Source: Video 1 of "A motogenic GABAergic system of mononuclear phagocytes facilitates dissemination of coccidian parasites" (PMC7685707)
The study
The authors examine whether immune cells of the mononuclear phagocyte system, from humans and mice, have components of GABA signalling, and what these do when the cells meet the parasites Toxoplasma gondii and Neospora caninum.

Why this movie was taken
It is a live calcium recording of mouse bone marrow-derived dendritic cells, apparently not exposed to parasites. Cells were loaded with the calcium dye Fluo-8H AM, placed on coated coverslips and imaged by confocal microscopy under continuous perfusion. Single panel. Colour is relative dye fluorescence, from blue (lowest) to red (highest); higher means more cytosolic calcium. Perfused in turn: GABA 1 mM (about 3:42-6:46 min:s), GABA 1 mM plus picrotoxin 100 µM, a GABA-A receptor blocker (10:35-13:32), and ATP 150 µM (17:08-19:52). The clock and drug label are printed top left; the clock reads 00:00 in the first frame and 20:11 in the last. Images were acquired at 1 s intervals; the movie appears to show only some of them. Scale bar 20 µm.

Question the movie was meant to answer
Does the calcium signal in these cells change during each perfusion, and if so in which cells and when?

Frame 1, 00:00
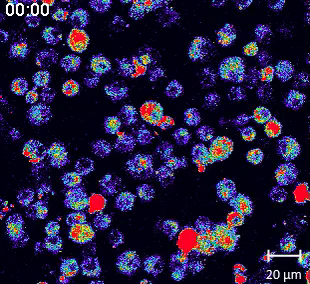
These are mouse bone marrow-derived dendritic cells, sentinels that take up antigen and use brief rises in cytosolic calcium to control motility, secretion and maturation. At rest, pumps in the plasma membrane and endoplasmic reticulum keep cytosolic calcium near 100 nM, so opening membrane channels or releasing stores gives a large signal. GABA-A receptors are chloride channels, so GABA could raise calcium only indirectly: if chloride leaves, the membrane depolarises and voltage-gated calcium channels may open. Picrotoxin tests whether any response needs that pore. ATP acts through purinergic receptors, P2Y releasing stores and P2X admitting calcium, and so probably serves as a check that the cells can respond.

No drug is present yet, and the population is at baseline: most cells, rounded and single or in small clusters, give low, grainy Fluo-8 fluorescence. A minority are much brighter, a few saturated throughout. These may be damaged cells that have lost calcium control, cells with spontaneous activity, or simply cells that took up more dye, since Fluo-8 is not ratiometric. Bright patches inside some cells could be dye trapped in organelles. One frame cannot separate these, so each cell's change from its own baseline will matter more than its brightness now.

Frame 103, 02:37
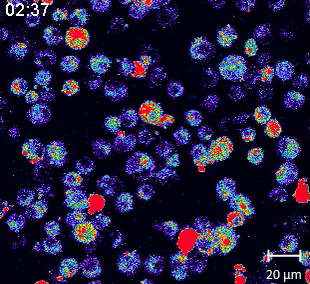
The dendritic cells are holding a steady resting calcium level before any drug arrives. Nearly every cell keeps its own brightness over these two and a half minutes, and no rise spreads through the population, so pumping and leak seem balanced.

The saturated cells never come down. Calcium spikes usually last seconds to tens of seconds, so this argues against spontaneous spiking and favours heavy dye loading or lost calcium control, although saturation would hide changes at the top of the scale. Bright patches also stay in place inside several cells, as expected for dye trapped in organelles.

Two places change abruptly. An elongated bright profile near the left edge gives way to a smaller, dimmer round cell between about 01:18 and 01:25. In the lower cluster, the cell beside the saturated one loses about half its signal within one step, just after 02:04, and shows a dark centre it lacked before. Because outline or texture changed at once in both, an overlapping cell probably moved or left the focal plane, though a fast calcium fall in the second is possible. Small shape changes elsewhere, such as a saturated cell at the right edge lengthening, do not come with a population calcium response.

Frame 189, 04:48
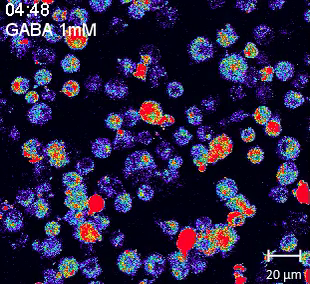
A calcium rise begins in many dendritic cells together at the end of this interval, about a minute into GABA. Through 04:41 the population stays flat, in the dim cells as well as the bright ones. At 04:48, one step later, about a quarter of the measurable cells stand more than 25% above their own baseline. The step is plainest in brighter cells of the central, right-of-centre, lower-left and lower groups, while most dim cells have barely moved. Such a shared start suggests a common trigger, which GABA could be; the minute's delay may be the time the solution takes to reach the cells, or slow signalling from receptor to calcium. One cell in the lower left had been drifting upward since before GABA, so it counts for less.

Two cells had already shown brief rises without drug. The large bright cell near the upper left saturates from 03:16 and the large upper-right cell peaks at 03:23; both are falling by 03:36, before the drug label. A whole-cell rise that reverses within tens of seconds, without a change in outline, fits store release or brief channel opening followed by pumping, and shows that at least one bright cell still controls its calcium. These two rises were isolated, unlike the shared start at 04:48.

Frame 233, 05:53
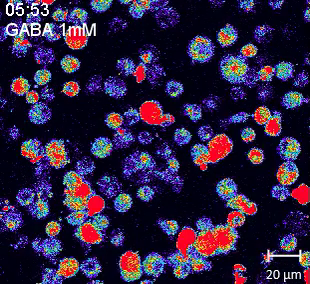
Calcium is now raised in more than half of the dendritic cells under GABA. The fraction more than 25% above baseline grows from about a quarter at 04:48 to nearly half by 05:07 and about 57% at 05:53. The central and right-of-centre cells are close to saturation by 05:07, whereas a lower-cluster cell and the round cell at the bottom, left of centre, climb from moderate signal over most of a minute. The upper-right cell rises by about half and stays up, and the upper-left cell gains saturation more slowly. Many dim cells rise too, though less, and some do not change.

The cells keep their positions, the uniformly saturated ones keep theirs, and neighbours rise by different amounts, so a shift of focus or detector gain explains this poorly. Unlike the brief pre-drug rises, this one starts in many cells together and persists, suggesting sustained entry or release outpacing the pumps. In other work on mouse bone marrow-derived dendritic cells, GABA also evokes calcium transients, and the cells express L-type voltage-gated calcium channels, mainly Cav1.3 (PMC5720541), so GABA-A depolarisation is a plausible cause here. Metabotropic GABA-B signalling is another. Unrelated spontaneous drift would not be expected to start in so many cells at once; reversal on washout and the picrotoxin test will matter.

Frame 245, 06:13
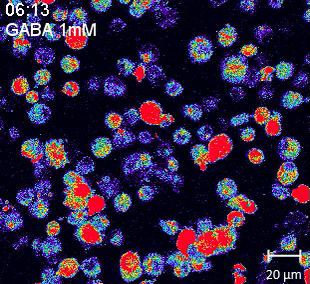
The dendritic cells that rose during GABA hold a raised plateau, with about 59% of cells still well above baseline and few new ones joining. The large right-of-centre cell and the lower-cluster cell next to the saturated one gain a little more saturation, and the large upper-left cell keeps creeping upward. The round cell at the bottom, left of centre, shows some breakup of its saturated area, but its overall signal falls by only 2-3%, within the fluctuation of the plateau, so I do not read this as recovery.

A lasting plateau suggests that calcium entry or release still balances or outpaces the pumps in these cells, although saturation could hide changes in the brightest. Nothing yet points to desensitisation of the response some 85 seconds after it began. The cells nevertheless differ in how high they settle, and a sizeable minority remain near baseline under the same perfusion, which fits uneven receptor or channel expression from cell to cell.

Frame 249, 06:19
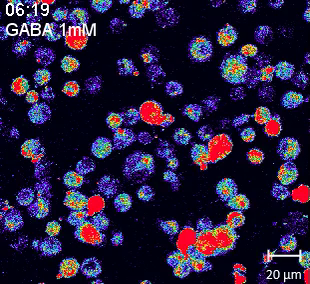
Two things happen within about six seconds: several dendritic cells come off the coverslip, and calcium begins to fall in many that stay. At least eight cells vanish completely, both saturated and dim, including the round GABA responder at the bottom left of centre, its dim neighbour and a saturated cell in the lower-left cluster. These sudden losses of signal are not calcium recovery. Where that last cell lay, its neighbours now show complete outlines, as if it had sat over them. Most other cells keep their positions, which argues against a general shift of field or focus.

Among the cells that remain, about a third drop by more than 15% in this one step, whereas almost none did in the step before. The large responders in the central, right-of-centre and lower clusters are slower and stay largely saturated, with some unsaturated speckle returning.

The coincidence is telling. A disturbance of the flow, perhaps a change of solution at the cells, could both carry off weakly attached cells and start the decline, although the GABA label is still on. A receptor or channel process that happened to end the rise at this moment is the alternative. The lost responder's washout cannot be followed.

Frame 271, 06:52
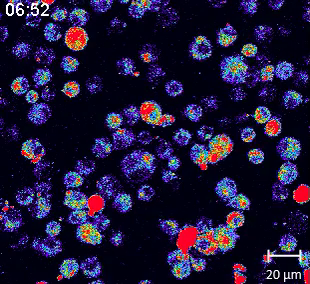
Cytosolic calcium falls back in nearly all the dendritic cells that rose during GABA, so they can still clear it. The typical cell is near its pre-GABA level by 06:33, only about 20 seconds after the plateau ended, and by 06:52 fewer than one in ten is still well above it. The large cells in the central, right-of-centre and lower clusters lose most of their saturation over about half a minute, a little behind the smaller cells. The decline was under way at 06:19 and most of it is over before the GABA label disappears. If the label marks the solution at the cells, receptor desensitisation, channel inactivation, depleted stores or stronger pumping must have ended the rise. The fall also began together with the loss of cells from the coverslip, so an earlier change of flow or solution is possible and would make this simple removal of GABA.

Dimmer centres emerge in the central cell and one lower-cluster cell, perhaps nuclei or vacuoles previously masked by saturation. Uniformly saturated cells in the lower left, lower cluster and at the right edge barely change, consistent with lost calcium control or heavy dye loading. A rise that began and ended in many cells together supports a transient response to GABA rather than independent spontaneous activity.

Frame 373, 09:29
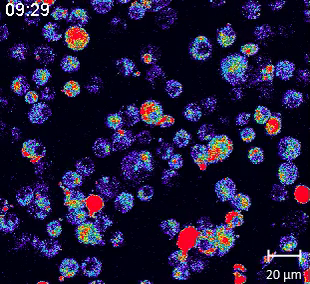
The dendritic cells settle to a lower, steadier calcium level during washout, so pumping again balances entry and release. The fast decline is over: the right-of-centre responder dims only a little further, mainly on its outer side, while the central one holds a mixed, partly saturated signal with little net change. Some lower-cluster cells, including two small ones at its base, also dim modestly, though slight movement or focus change could contribute.

No comparable sustained rise appears in two and a half minutes without drug. Brief spikes could be missed at this sampling, but a minute-long plateau like the one during GABA should not be, so its absence makes spontaneous activity a less likely cause without excluding it. The uniformly saturated cells still do not recover. The responders that remain are now steady enough to test under GABA plus picrotoxin, although a weak second response could also reflect lingering desensitisation.

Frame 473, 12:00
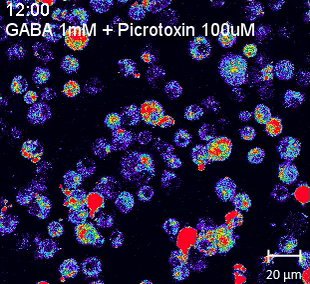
The dendritic cells stay near their washout calcium level about 85 seconds into GABA plus picrotoxin, with no shared rise. The central responder keeps its mixed, partly saturated signal, and the lower-cluster responders change little. The right-of-centre one brightens gradually until about 11:45 and has slipped back by 12:00, and its bright area shifts toward its outer edge around a dimmer interior. That is far from the near saturation it reached under GABA alone, and probably reflects a small local fluctuation or movement of the cell. The population drifts up by only about 5% at most before returning. Dim cells hold their baselines and uniformly saturated ones still do not recover.

This is already a fair comparison. Under GABA alone the shared rise started about 65 seconds after the label and had reached nearly half of the cells by 85 seconds; at the same delay here only about one cell in 25 is comparably raised. That is what block of the GABA-A chloride pore would predict, and it counts against GABA-B signalling, which picrotoxin should spare. Desensitisation left over from the first exposure could also blunt a second response, and the later minute of this exposure still has to be seen.

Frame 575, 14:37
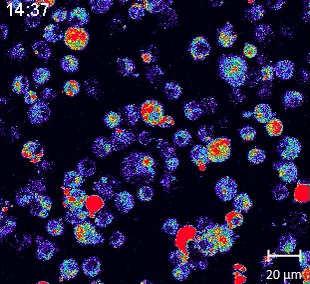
The dendritic cells complete the GABA plus picrotoxin exposure without repeating the shared rise seen under GABA alone. From 12:00 until the label disappears, the central and lower-cluster responders stay near their washout level, and the right-of-centre one gains only a little saturation around 12:33, never reaching its earlier plateau. This fits a response that needs the GABA-A chloride pore and counts against GABA-B signalling. Lasting desensitisation from the first exposure could look the same, although in other work single dendritic cells responded to consecutive GABA applications (PMC5720541), which makes it less likely.

One cell does respond: the large cell near the upper left saturates throughout by 12:33, holds for about half a minute, and is back near its starting level by 13:12. Apparently the same cell spiked in much the same way before any drug, so this is probably spontaneous activity, and it shows that picrotoxin does not abolish calcium rises in this cell.

The uniformly saturated lower-cluster cell changes shape rather than brightness, becoming crescent-shaped around a dark notch that widens slowly from about 12:00; a neighbour pressing on it or slow deformation could do this.

Early washout brings no population rebound. Whether the quiet responders can still raise calcium remains for ATP to test.

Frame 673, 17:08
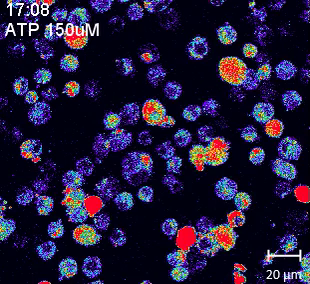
ATP appears to be raising cytosolic calcium in a subset of the dendritic cells. Through washout the population stays quiet, with no rebound as picrotoxin leaves, up to about 17:00. Then, essentially within one step from 17:01 to 17:08, when the ATP label appears, several cells rise together: the large upper-right cell nearly saturates throughout, the immediate neighbour of the right-of-centre GABA responder more than doubles, and cells in the lower cluster, lower left and at the left edge brighten.

Such fast, near-synchronous rises fit P2X entry or P2Y store release, and arrive with the label instead of a minute after it as with GABA. The upper-right cell also brightened before any drug, so it alone would prove little. Outlines also change across the field in the same step: several cells become rounder or shift slightly, and the crescent-shaped saturated cell suddenly fills out. The incoming solution or a small focus shift probably disturbed the field, which may contribute to modest changes but hardly explains the largest rises.

Most dim cells have not responded yet. The lower-cluster GABA responder can still raise calcium, whereas the central one barely changes, so its quiet under picrotoxin remains harder to interpret.

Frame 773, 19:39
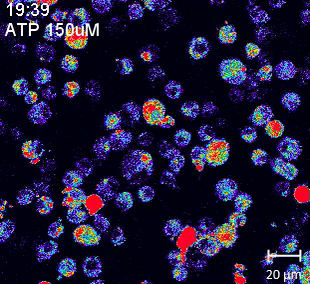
ATP sets off a widespread but brief calcium transient in the dendritic cells. It peaks between 17:14 and 17:21, when about half of the measurable cells stand more than 25% above baseline, including formerly dim ones, a cell just below and left of the right-of-centre responder and a small cell at the top of the lower cluster that saturates. The large upper-left cell saturates from 17:14 to about 17:47. The timing differs between cells: the upper-right one is falling by 17:21, the central GABA responder climbs from 17:14 and stays high past 17:50, and the lower-cluster responder peaks only around 17:41. The typical cell is back near baseline by 17:54, and the central and lower-cluster cells recover over the next 30-50 seconds, all with ATP still labelled.

A short peak fits P2Y store release or fast-desensitising P2X channels better than sustained entry through P2X7, which in osteoblasts dominates only at higher, millimolar ATP (PMC8248741). Receptor desensitisation, emptied stores and pumping could end it.

The central cell, which I had noted as barely changing, was simply late. Its quiet under picrotoxin therefore did not reflect lost calcium capacity or dye, though GABA-receptor desensitisation remains possible. The uniformly saturated cells still show no measurable response.

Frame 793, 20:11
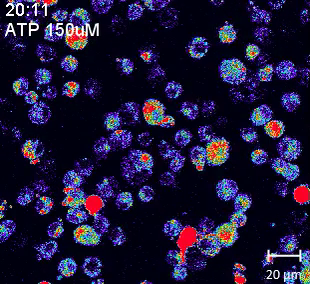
The dendritic cells stay at their recovered calcium level, with no second peak or oscillation in these last 30 seconds. The central, right-of-centre and lower-cluster responders keep their mixed, partly saturated signal, and the small shifts of bright area within them are no larger than ordinary fluctuation. The ATP label is still on at the end, although perfusion is listed as stopping near 19:52, so I cannot tell whether ATP is still present. Either way, clearance has caught up with entry and release, as expected after a transient purinergic response.

Over the whole movie, GABA was followed after about a minute by a shared rise in somewhat more than half of the cells that held for about 85 seconds, GABA plus picrotoxin by no comparable rise, and ATP by a faster, shorter one in a similar share of cells. More than half of the GABA responders that stayed attached also responded to ATP. This pattern fits a GABA-A-dependent signal in many of the cells. Without a second exposure to GABA alone in this movie, desensitisation remains an alternative, though repeated GABA did work in other dendritic cells (PMC5720541). The uniformly saturated cells never changed measurably and cannot be interpreted.

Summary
Dendritic cells hold resting cytosolic calcium low by pumping. Channel opening or store release raises Fluo-8 fluorescence until clearance catches up. Before any drug, most cells were steady, with brief rises in two large cells around 03:16-03:23. About a minute into GABA, between 04:41 and 04:48, many cells started to brighten together; by 05:53 more than half were well above baseline, and central, right-of-centre and lower-cluster cells were near saturation. Between 06:13 and 06:19 at least eight cells, including one responder, vanished, probably by detaching, and calcium began to fall in many that stayed. The typical cell was back near baseline by 06:33, with GABA still labelled. Under GABA plus picrotoxin (10:35-13:32) there was no comparable rise, although one upper-left cell saturated from 12:33 to about 12:59. From 17:08 ATP was followed by a faster transient in about half of the cells, peaking at 17:14-17:21; it had mostly subsided by 17:54 and left the last responders over the next 30-50 seconds. If GABA acts through GABA-A chloride channels, depolarisation and voltage-gated calcium entry are a plausible link, supported by other work on these cells (PMC5720541), but voltage was not measured here.

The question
The movie largely answers this. Calcium rises during GABA in somewhat more than half of the cells, strongly in the central, right-of-centre and lower-cluster cells and more weakly in many dim ones (compare 04:41 with 05:53), and has largely fallen by 06:52. During GABA plus picrotoxin there is no comparable rise: at the delay when nearly half of the cells had risen under GABA alone, only about one in 25 had, and 14:37 looks much like late washout. ATP raises calcium in a similar share of cells, from about 17:08 to 17:54, with recovery by 20:11. The timing of the changes is clear, but their cause is less so. The shared start argues against independent spontaneous activity, but cell loss and saturation complicate the GABA response, and without a second exposure to GABA alone, desensitisation could mimic picrotoxin block. Uniformly saturated cells cannot be judged.

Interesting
1. The GABA response starts about a minute after its label and starts ending almost half a minute before the label goes, in the same few seconds as cells detach; ATP acts as its label appears. Either the GABA label does not mark when the solution reached the cells, or signalling is slow and then desensitises. I am fairly sure of the timing but not of the mechanism. A dye in the perfusate, repeated GABA pulses and voltage recording would separate these.

2. A large upper-left cell saturates before any drug and, apparently as the same cell, again under GABA plus picrotoxin, each time for tens of seconds, yet rises slowly under GABA and fast under ATP. Its spikes may not need GABA-A receptors. I am moderately sure, since there are only two such spikes. Long drug-free recordings, then calcium-free medium or store depletion, could show the source.

3. A uniformly saturated lower-cluster cell, rounded with a thin stalk at the start, slowly becomes crescent-shaped from about 12:00 and fills out within seconds as ATP arrives, ending again as a rounded cell with a stalk at 20:11. It may be a living, dye-heavy cell, but the sudden return came when many outlines shifted, so passive deformation, a neighbour's movement or focus could do this. My confidence is low. A viability dye, a ratiometric calcium indicator and z-stacks would distinguish these.

